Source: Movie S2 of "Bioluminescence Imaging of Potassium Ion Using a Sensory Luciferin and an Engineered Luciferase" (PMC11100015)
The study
The authors attach a K+-binding crown ether to a luciferin (potassiorin), engineer a luciferase (BRIPO) to work with it, and test the pair as a K+ indicator in purified protein, cell lines, neurons and mice.

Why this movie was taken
It is part of the tests in cultured cells. HEK 293T cells stably expressing the mouse K+ leak channel mTrek and other ion channels were transfected with BRIPO and kept in low-K+ buffer (5.3 mM KCl), with 50 µM potassiorin as the expected substrate. Arachidonic acid (20 µM), which stimulates mTrek, is added during imaging; the frame of addition is not stated. Single panel: pseudocoloured bioluminescence intensity (black/purple low, yellow/white high; scale 0-255), without excitation light. Light output depends on K+ and also on substrate, which is used up over time. 40x objective, 10 s exposures with no interval; no clock printed. Scale bar 50 µm.

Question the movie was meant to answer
Does bioluminescence of the cells change when arachidonic acid is applied, and if so in which direction, when and in which cells?

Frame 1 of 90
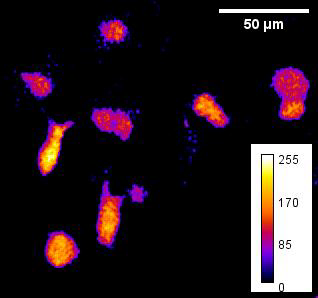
These HEK 293T cells hold a steep K+ gradient: the Na+/K+-ATPase typically keeps cytosolic K+ above 100 mM, against 5.3 mM in this buffer. Their added mTrek channels are K+ leak pores. Arachidonic acid is known to promote opening of TREK-type channels, so K+ should flow outward and hyperpolarise the cell; whether this drains enough K+ to lower the bulk concentration is what the indicator must reveal. BRIPO oxidises potassiorin to make light, and the crown ether on that luciferin makes the output K+-sensitive. The sign is inverse: in this study's companion recording of HEK 293T cells, forcing K+ out with nigericin, bumetanide and ouabain raised the light by about 30%. K+ loss should therefore brighten the cells, while substrate consumption should dim them.

Nine cells or touching pairs are already glowing, so BRIPO is active and substrate has reached it. Light fills the rounded bodies and tapering processes rather than outlining the membrane, which suits a cytosolic enzyme, although widefield light cannot exclude surface signal. One elongated cell is near the top of the scale while neighbours, including the two lobes of the central pair, are much dimmer. This spread probably reflects uneven transfection, substrate entry and cell thickness more than different K+ levels. I take this as the starting state, though one frame cannot show whether output is steady.

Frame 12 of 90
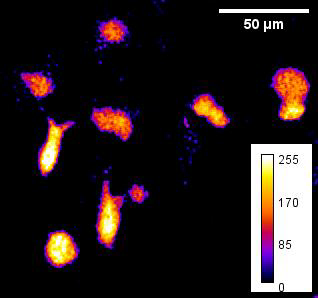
Light output jumps together in all the glowing cells, after a steady stretch of roughly 110 s. Through frame 11 the cells mostly only flicker, so substrate supply was nearly keeping pace with consumption. Then, within the single 10 s exposure of frame 12, every cell brightens, by about a fifth to two fifths and a third on average on the displayed scale. The dim central pair gains as much as any, and the elongated and bright round cells reach the top of the scale in small patches of their cores.

Such synchrony points to a shared trigger in the bath, plausibly the arachidonic acid addition, although no label marks it. Brightening is the direction K+ efflux through mTrek should give, because K+ loss raises this indicator's light. The speed is less easily explained: in HEK cells expressing human TREK-1, superfused arachidonic acid took about 4 min to reach half its effect [PMC11220079]. Mixing may also have delivered fresh potassiorin, or the fatty acid may have eased its entry across the membrane. The cells keep their outlines, so swelling or refocusing is unlikely, and the dark surroundings argue against a large leak of room light. Whether the rise lasts will help separate these.

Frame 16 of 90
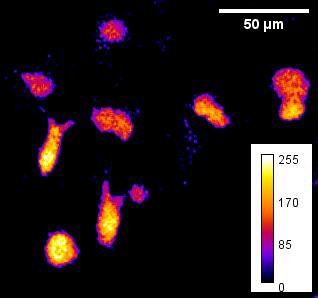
Light output now falls in all the glowing cells over about 40 s, so the jump was a brief peak rather than a new plateau. The two elongated cells lose most of their brightest cores, and the triangular cell and the round cell above it fade most, the latter already slightly below where it started. The central pair and the bright round cell lose least, under a tenth, and stay well above their starting levels.

If the jump reported K+ leaving through mTrek, a fall would mean K+ being regained through the Na+/K+-ATPase, or substrate use masking a K+ loss that persists. BRIPO using up a pulse of newly arrived potassiorin would give the same decay without any K+ change. Continued K+ loss alone should push the light the other way. It would in any case need matching charge movement, such as Na+ entry or Cl− exit; otherwise the cell hyperpolarises toward the K+ equilibrium potential and net loss slows. The uneven decline could reflect channel density, enzyme level or substrate entry. Cell outlines hold, so rupture or detachment is unlikely. A drop below the original baseline would favour substrate run-down.

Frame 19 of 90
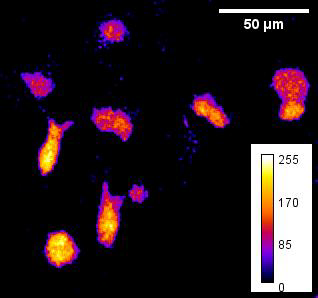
The cells keep losing light for another 30 s, so whatever drives the decline is still acting. The bright round cell now dims clearly and loses much of its palest core. The triangular cell, the lower elongated cell and both touching pairs nearest the outer edge fade further, while the upper elongated cell and the smallest cell barely change.

Touching partners fade nearly in step: the two members of the outer pair each lose about an eighth, and the two lobes of the central pair about a tenth. Separate cells differ more. Measured against its own start, the round cell above the triangular cell is already below baseline, the triangular cell is back to it, and the bright round and smallest cells remain about a fifth or more above. Brightness does not predict this order, since dim cells are at both extremes. If BRIPO were simply exhausting potassiorin inside each cell, I would expect the enzyme-rich, brighter cells to run down fastest; this hints otherwise, but weakly, because thickness also sets brightness. Differing K+ loss through mTrek, which would hold the light up, could explain it, but so could differing substrate uptake. Outlines remain intact, so these cells are not visibly shrinking or detaching.

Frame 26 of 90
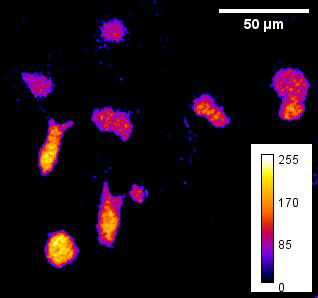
The cells are still losing light, but only slowly over these 70 s, so the fast decay after the peak gives way to a long, shallow decline. The central pair, the triangular cell, the round cell above it, both other pairs and the elongated cells each lose about a tenth or a little more, and on average the cells are back at their starting light. The triangular cell and the round cell above it are now clearly below it. K+ loss brightens this indicator, so a fall past baseline is better explained by BRIPO using potassiorin faster than it enters than by K+ draining through mTrek. A return to baseline could still hide some K+ loss offset by less substrate.

The bright round cell levels off after the drop I reported at frame 19 and, with the smallest cell, stays above its starting level. A uniform fall in bath substrate alone should have dimmed them too, and little of either cell is clipped. Better potassiorin supply could protect them, and so could a retained K+ deficit from stronger mTrek activity; the light alone cannot choose.

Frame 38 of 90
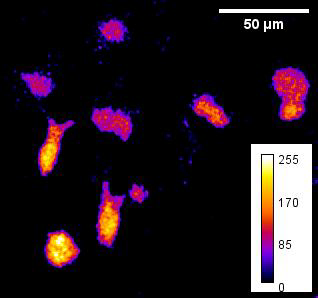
The slow decline I described at frame 26 has levelled off: over these 120 s most cells hold their light output within the flicker. The central pair, the triangular cell and the outer pair end close to where they began, so BRIPO still has potassiorin to oxidise, and entry into the cells probably keeps pace with its use. Exhaustion of substrate alone should have kept dimming them.

The plateau sits at or somewhat below the starting light in most cells, so there is no standing brightening of the kind a lasting K+ loss should give. If mTrek is open, the cell would settle near the K+ equilibrium potential, where little net K+ leaves and the Na+/K+-ATPase can replace it. The light cannot tell this from cells whose bulk K+ never fell, or from a K+ deficit masked by lower substrate.

The lower elongated cell behaves differently: after dipping near frame 30 it climbs steadily by more than a tenth, and the bright round cell gains a few percent. The climb spans many exposures, so it is more than flicker. Cell-specific potassiorin supply or a K+ loss confined to that cell would both fit, as would a change in its thickness.

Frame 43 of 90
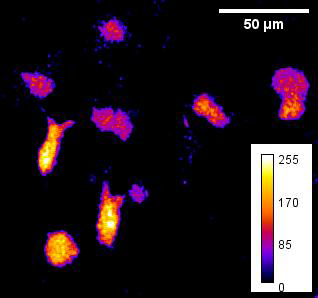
For about 40 s the cells hold the plateau, so BRIPO's output still shows no continuing K+ change or substrate run-down. In the last 10 s exposure the cells diverge abruptly. The triangular cell, the round cell above it, the upper elongated cell and the pair beside the outer pair brighten by roughly a tenth to a fifth, the lower elongated cell by less, and both elongated cells regain pale cores. The bright round cell, which had kept its gain until then, loses its palest patches, and the smallest cell dims by about a sixth. The central pair barely changes.

The whole field also shifts by a little over 0.1 µm in this same exposure, far more than between other exposures. Opposite steps in cells of different shape, at the moment of a shift, are best explained by a small nudge of the stage or focus, which would sharpen some cells and blur others. Arachidonic acid opening mTrek, or fresh potassiorin from added solution, should have pushed most cells the same way. A single exposure cannot show whether the new levels last, but I would not read them as K+ changes.

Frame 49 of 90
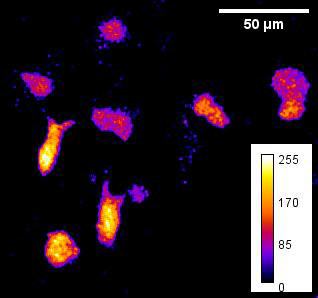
The step I saw at frame 43 lasts, and the cells otherwise hold steady for these 60 s. The triangular cell wavers but stays about a sixth above its earlier plateau, as do the round cell above it and the upper elongated cell, with smaller lasting gains in the lower elongated cell and the pair beside the outer pair. The bright round cell stays about a tenth lower and the smallest cell about a quarter lower. The central pair is unchanged.

The changes came in one exposure with no further build-up, they go both ways, and the small displacement of the field persists with them. That supports a lasting change of focus or stage position over any drift in K+ or potassiorin, and it means that levels before and after frame 43 cannot be compared cell by cell as biology.

Within the new view, flat output means potassiorin entry and use are still roughly balanced, and that any K+ leaving through mTrek is probably matched by pump uptake or too small to register. K+ loss would brighten the cells and falling substrate would dim them, so the two could also cancel. If arachidonic acid had been added within this window, the cells show no shared response to it yet.

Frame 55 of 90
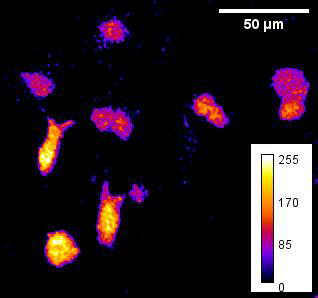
Nearly all the cells remain on the plateau for these 60 s, so there is still no shared brightening that would signal K+ leaving through mTrek across the population. The triangular cell, the central pair and the elongated cells only waver around their levels, the outer pair slips by a few percent, and the smallest cell flickers widely.

The bright round cell is the exception. It climbs over the whole interval, by about an eighth or a little more, fills with more near-saturated signal and recovers what it lost at frame 43. A change in bath substrate should have reached its neighbours too, so something local is more likely, such as easier potassiorin entry through its own membrane. K+ loss from this cell alone would also brighten it, so stronger mTrek activity there cannot be excluded. Its outline offers another reading: one flank now ends in a blunt, bright corner where the cell was rounder at the start, and a change in shape or thickness would alter the light collected from it.

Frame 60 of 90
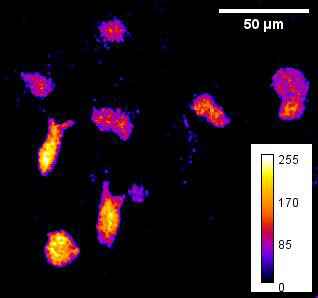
The dimmer cells stay on the plateau for these 50 s, so BRIPO still gives no sign of a population-wide K+ loss, which should brighten them. The central pair, the triangular cell, the round cell above it and the pair beside the outer pair only waver. The outer pair is fading slowly and now sits about a tenth below its opening level.

The bright round cell gives back part of the gain I noted at frame 55, fading over the last three exposures, but ends no lower than at frame 49, so its rise is only partly reversed. The lower elongated cell also ends a little dimmer, and the smallest cell drops at once and stays low, but each has varied this much before.

These small losses are the direction of potassiorin run-down or K+ regained, not of K+ leaving through mTrek. Run-down in the cells using potassiorin fastest should also dim the upper elongated cell, yet it keeps its pale core. The steady outlines give no sign of shrinkage, so any net salt loss accompanying K+ must be small.

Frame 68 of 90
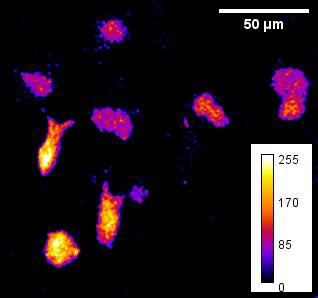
The cells are still on the plateau after another 80 s, so BRIPO reports no shared K+ loss and no clear run-down of potassiorin. The small losses I noted at frame 60 do not build. The bright round cell dips, then ends with more near-saturated signal, the lower elongated cell wavers without a net fall, and the smallest cell stays low. Both elongated cells lose some of their palest signal midway and regain it within a few exposures, too briefly to suggest K+ draining and being pumped back.

The central pair and the pair beside the outer pair end slightly dimmer, but within their flicker. In HEK cells expressing human TREK-1, superfused arachidonic acid took about 4 min to reach half its effect [PMC11220079]. If it arrived with the early jump, most channels should have opened well before now, yet no slow brightening followed; K+ loss is then either balanced by Na+/K+-ATPase uptake, too small to register, or masked by falling substrate. If it has not yet been added, this stretch is simply the baseline.

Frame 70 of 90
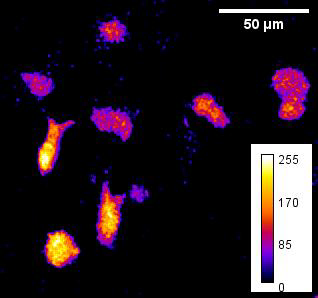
The cells remain on their plateau for these 20 s, so BRIPO gives no sign of a fresh K+ loss or of potassiorin running out. The small changes do not share a direction. The triangular cell brightens slightly and then dims, the upper elongated cell loses and regains part of its near-saturated core, and the bright round cell ends with fewer near-saturated patches.

The larger cell of the outer pair and one lobe of the central pair end a little brighter, which slightly offsets the dimming of the central pair I noted at frame 68. Arachidonic acid reaching the shared bath and opening mTrek should push most cells the same way, unless channel activity differs widely between them. Scattered gains and losses this small more probably reflect the few photons collected per exposure than K+ movement, so no response can be read here.

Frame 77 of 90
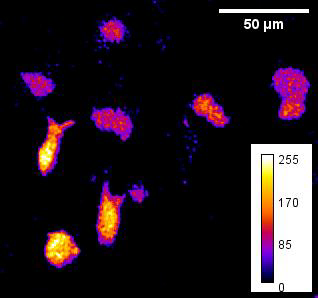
The cells stay on their plateau for another 70 s, so BRIPO shows no shared K+ loss and no clear run-down of potassiorin. The bright round cell regains near-saturated patches, the smallest cell brightens slightly, and the triangular cell brightens and fades twice. The larger cell of the outer pair loses the gain I noted at frame 70 in the very next exposure, so that gain was flicker. In the central pair, the dimmer lobe now nearly matches its partner, but their balance has shifted between exposures too often to suggest separate K+ changes.

The cells also keep their enzyme: glow still fills each body to the same edges, with no spreading halo. That argues against gross membrane rupture, which a fatty acid can cause at high doses, and which would dissipate the K+ gradient. It does not show that K+ is unchanged, since pump uptake could be balancing a leak through open mTrek.

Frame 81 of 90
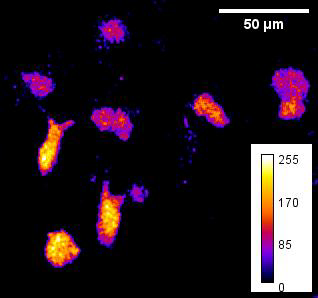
The cells stay on their plateau for another 40 s, so BRIPO still reports neither a shared K+ loss nor a clear run-down of potassiorin. The small changes are mixed. The bright round cell and the upper elongated cell end with less near-saturated signal, and the smallest cell dips in the last exposure after holding the slight gain I noted at frame 77. Meanwhile one lobe of the central pair and the neighbouring pair end slightly brighter. The round cell above the triangular cell dips and partly recovers within 20 s. None of this exceeds earlier flicker.

Besides pump uptake balancing a leak through mTrek, the indicator itself could hide a modest loss: if potassiorin's crown ether is nearly saturated at resting cytosolic K+, which I am only guessing, K+ would have to fall substantially before light output rose. A flat signal therefore limits how large any K+ change can be, without showing whether the channels are open.

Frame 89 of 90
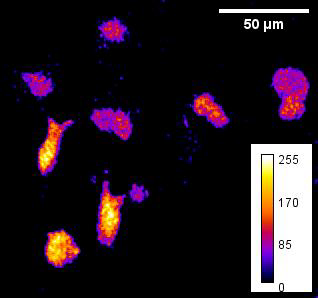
The cells stay essentially on their plateau for these 80 s, so BRIPO reports no clear late K+ loss. The lobe of the central pair that faces the elongated cell fades, recovers at frame 86 and fades again, giving back the gain I noted at frame 81. The neighbouring pair and the small partner of the outer pair also end a little dimmer, within their flicker. The bright round cell has slipped by several percent since frame 77 and the upper elongated cell by a little less, while the lower elongated cell regains near-saturated signal, so there is no common direction.

The synchronous jump near 110 s and its decay therefore remain the only clear shared response. If arachidonic acid caused it, the rise has the direction expected of K+ leaving through mTrek, but its speed and the early decay point to a change in potassiorin supply or use as well. Without a vehicle control or a K+-insensitive luciferin, the two cannot be separated here.

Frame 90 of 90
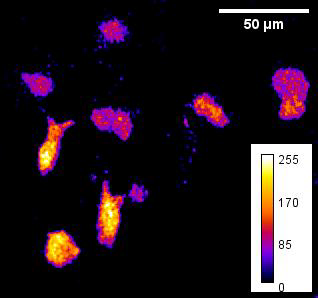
The cells finish the recording still on their plateau, and this last 10 s exposure brings no shared change in BRIPO's output. The lobe of the central pair facing the elongated cell and the small partner of the outer pair regain a little light, so the dimming I noted there at frame 89 was probably flicker. The triangular cell only redistributes its signal, while the round cell above it dims slightly. The elongated cells keep their pale cores, so potassiorin is still reaching the enzyme.

The cells' one clear shared response remains the early jump and its decay over the following minutes. K+ loss through mTrek could contribute to the rise, since K+ loss brightens this indicator, and the decay could then be K+ regained or substrate used up. The later steadiness argues against a large, continuing K+ loss, yet cannot show that the channels stayed shut, because pump uptake or a balancing fall in substrate supply could hide a leak.

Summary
These HEK 293T cells carry mTrek, a K+ leak channel, and BRIPO, which oxidises potassiorin to make light in a K+-dependent way. Arachidonic acid should open mTrek and let K+ out. In the study's companion recording, forcing K+ out of HEK 293T cells raised the light by about 30%, so K+ loss should brighten these cells and substrate use should dim them. A lasting fall in cell K+ requires balancing ion movement and a leak faster than Na+/K+-ATPase uptake.

For about 110 s the glowing cells held steady. In the single exposure of frame 12 (about 2 min) all nine cells or pairs brightened together, by 19–43% (mean about 32%) on the displayed scale. They lost light quickly at first and on average were back at their starting level by about frame 22, some 100 s after the peak. Most then settled on a plateau at or below the start, until 15 min. At frame 43 several cells stepped up and others down, lastingly, as the field shifted by a little over 0.1 µm; this is probably a focus or stage change.

At the end the round cell at the top of the group, the triangular cell, the outer pair and the pair beside it are dimmer than at the start; the bright round and lower elongated cells are brighter.

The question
The movie answers this partly. Bioluminescence changes in all the glowing cells: a shared rise at frame 12, then a fall to about frame 26 and a plateau. If arachidonic acid caused the rise, its direction and size are those expected of K+ efflux. It is transient in most cells, however, so a lasting K+ loss is not shown. The addition time is unmarked, and substrate delivered on mixing, then used up, could explain both phases. The movie is therefore consistent with mTrek lowering cell K+, but does not prove it without a vehicle or K+-insensitive control.

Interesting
First, the jump is faster than expected. It is complete within one 10 s exposure and decays at once, whereas in the companion K+-efflux recording the light builds over several frames and stays high for several more. In HEK cells expressing human TREK-1, superfused arachidonic acid took about 4 min to half-activate the current [PMC11220079]. I am fairly sure of the mismatch; that solution mixing or substrate entry supplies part of the jump is a guess. Adding vehicle alone, then arachidonic acid, would test it.

Second, the cells return at different rates: by frames 24–26 the bright round and smallest cells are still 15–24% above their start while the triangular cell and the round cell above it are 15–18% below, and brightness does not predict the order. I am fairly sure of the difference, less of its cause. Uneven mTrek activity, potassiorin entry or enzyme level could produce it. Tagging mTrek and BRIPO with separate fluorophores would separate these.

Third, the bright round cell becomes more angular, its corner pointed by about frame 34 and filled with light from about frame 43 to the end. This may be a protrusion or changed adhesion, possibly affecting thickness and hence brightness. I am moderately sure of the shape change, though the shift at frame 43 may exaggerate it; a link to arachidonic acid is a guess. Membrane-dye or transmitted-light imaging with vehicle controls would test it.

